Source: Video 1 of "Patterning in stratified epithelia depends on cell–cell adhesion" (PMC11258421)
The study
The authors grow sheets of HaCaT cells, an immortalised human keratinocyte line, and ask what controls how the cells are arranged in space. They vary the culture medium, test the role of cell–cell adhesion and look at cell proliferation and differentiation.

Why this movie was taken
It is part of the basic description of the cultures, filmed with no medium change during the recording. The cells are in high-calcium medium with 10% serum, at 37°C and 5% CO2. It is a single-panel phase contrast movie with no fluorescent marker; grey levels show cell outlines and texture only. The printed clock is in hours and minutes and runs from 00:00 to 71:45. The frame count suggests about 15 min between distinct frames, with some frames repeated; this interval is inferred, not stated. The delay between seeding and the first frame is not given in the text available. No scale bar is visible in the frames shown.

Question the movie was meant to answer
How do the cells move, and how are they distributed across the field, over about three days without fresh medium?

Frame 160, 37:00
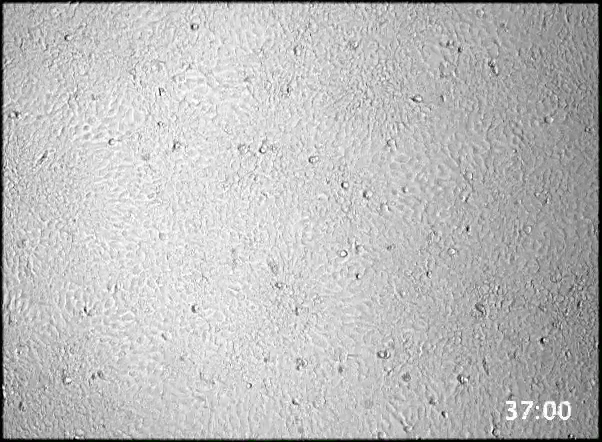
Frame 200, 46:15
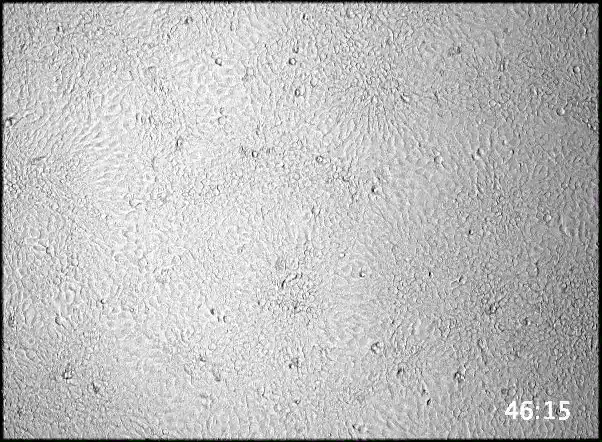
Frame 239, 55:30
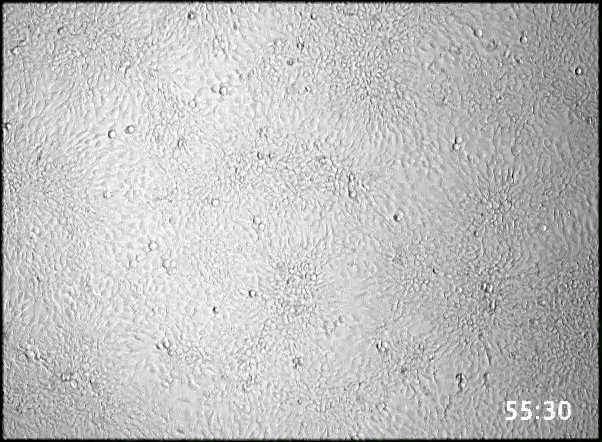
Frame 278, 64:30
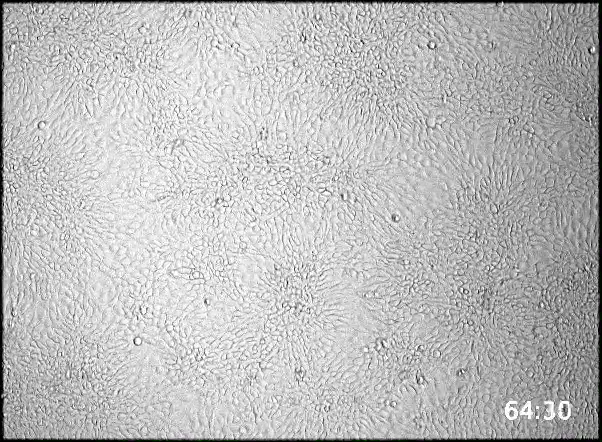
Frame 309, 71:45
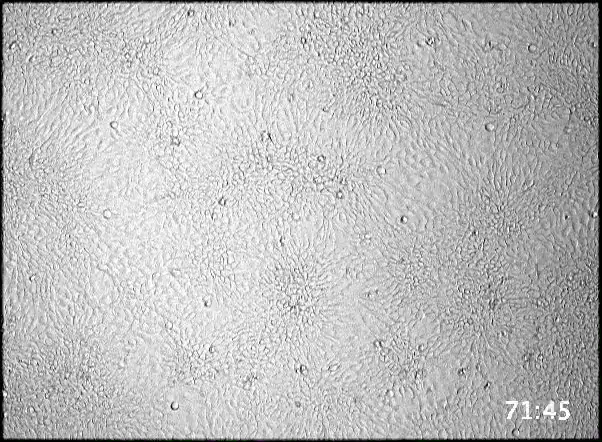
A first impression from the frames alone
Measured inward transport looks too small to explain the density contrast. Frames: texture around foci converges by only about 5% in area per nine hours between 37:00 and 55:30, and most riding bodies move less than a body width. Cells in the foci nevertheless end up looking much smaller than those in the pale areas. Inference: the contrast may not come mainly from sheet flow. Cells in the foci could become taller with a smaller footprint, cells between foci could flatten, basal cells could slide beneath the texture and riding bodies, or the foci could be building a second layer. Established knowledge: keratinocytes in high calcium can stratify and can crawl beneath a stable apical surface. Cells were not counted, so the mismatch is qualitative.

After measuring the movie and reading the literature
Slow flow matches most of the crowding contrast
Crowded spots in a skin-cell sheet contract by only about 5% per nine hours, but summed over time and combined with the stretching of the pale areas between them, this slow flow matches most of the apparent difference in crowding, although cells could not be counted and the foci alone gain less by flow than their texture suggests.

What could not be tested comes first: cells were too small to count, so the decisive test is missing, and phase contrast shows neither height, layers nor basal movement.

The first reader saw that crowded foci in a HaCaT sheet contract by only about 5% per nine hours, judged this too little for their final crowding, and proposed height change, stratification or hidden basal movement.

The rate is right. Foci contract 5.8% and 5.0% in the two windows from 37:00 to 55:30. Imposed convergence is recovered at gain 0.87 or better, and random frame order largely removes the signal.

The mismatch is not supported for the contrast between regions. Pale areas stretch by about the same 5%, so the ratio changes twice as fast, and the process starts before 37:00. From 36 h, 4 of 5 separate foci converge and 6 of 6 pale areas expand; one focus goes the other way. Integrated flow predicts a density ratio of 2.0-2.2 from 10 h, 1.5-1.6 from 28 h and 1.35-1.41 from 36 h. A texture-scale proxy for cell area rises 2.29, 1.83 and 1.56-fold from 10, 28 and 37 h. Flow thus matches roughly two thirds to nearly all of the rise, and its map matches the final texture (r 0.67-0.81).

One result goes against this. Foci gain only 1.21-fold by flow from 28 h, while their texture implies 1.64-fold; pale areas also need an extra factor, 1.17. Field-wide division or a focus change could supply most of this, but a part specific to foci remains open. Bodies riding on the sheet follow the flow (18 tracks, r 0.69) yet move further than it predicts.

Two other movies agree in direction. With fresh medium, foci expand 1.34-fold in five hours (V3); in V2 they expand for eight hours and later contract as the pattern returns. V4 was not measured.

The three-dimensional alternatives are already in the source: dense areas are cuboidal and stratified, sparse areas flat, and dividing cells lie in sparse areas, which opposes the contrast. Its model is adhesion-driven flow without stratification. A shrinking footprint is itself convergence, so height change does not compete with flow. Fibroblasts at imposed defects are a published contrary case.

Verdict: rate confirmed; insufficiency of transport not supported, at moderate confidence (0.65), in one movie. Only the flow budget is new, and it supports the ordinary picture.

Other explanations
1. Cells taller in foci, flatter between. Shown at the endpoint by the source (cuboidal, compact versus flat). A smaller footprint in a connected sheet is itself convergence, so this accompanies flow. As a cause without flow: 0.1.
2. Second layer in foci. The source shows stratified, KRT10-positive foci. Fits the extra factor being larger in foci (1.36 against 1.17 from 28 h). Minor contributor: likely; main cause of the relative contrast: 0.15.
3. Basal cells sliding under a stable texture. Invisible in phase contrast. Bodies and texture move together but not equally (slope 1.29), and both may be apical. 0.1.
4. Local division. The source puts PH3-positive cells in LOW density areas (text; Fig 5C), which opposes the contrast; field-wide division could supply the common factor. As cause of the contrast: 0.03.
5. Artefact. For the flow unlikely: affine change at most about 0.35% per window, injections recovered. The texture proxy is focus-sensitive, so the size of the contrast is uncertain.

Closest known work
Nearest opened: PMC11258421 (source; passages and five figures). Same pattern, height difference, stratification, and migration after medium change; what it lacks is a quantitative flow budget. That budget is all that is left as new, and it is a measurement supporting the expected picture.
PMC10372565 (opened at passages): fibroblasts at imposed +1 defects have density variation NOT explained by collective migration and attributed to shape-dependent division. Same logic, different cells and imposed defects; here convergence is measurable.
Not opened, search openings only: PMC13768340 (epithelial stratification from dispersed origins), PMC11008847 (epithelial architecture and density), PMC6904747 and PMC8128884 (optical flow of keratinocytes for culture quality).

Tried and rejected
Unregistered flow maps: lags 1 and 4 disagreed because of stage jitter; redone after registration. Cell counting: enlarged patches too coarse, especially in pale areas, so no counts exist and the decisive test could not be run. Mean spatial frequency: flat and focus-sensitive. V3 texture scale: jumped from 2.65 to 5.45 px in 2 h, granule-dominated. V2 start-to-end darkness (r 0.9) may include fixed illumination. Late/early brightness agrees only moderately with flow density (r -0.59). Texture at 28 h does not yet resemble the final map (r 0.0, after 0.3 at 20 h), which shows how much the proxy varies and that the flow began before the fixed-place pattern was visible.

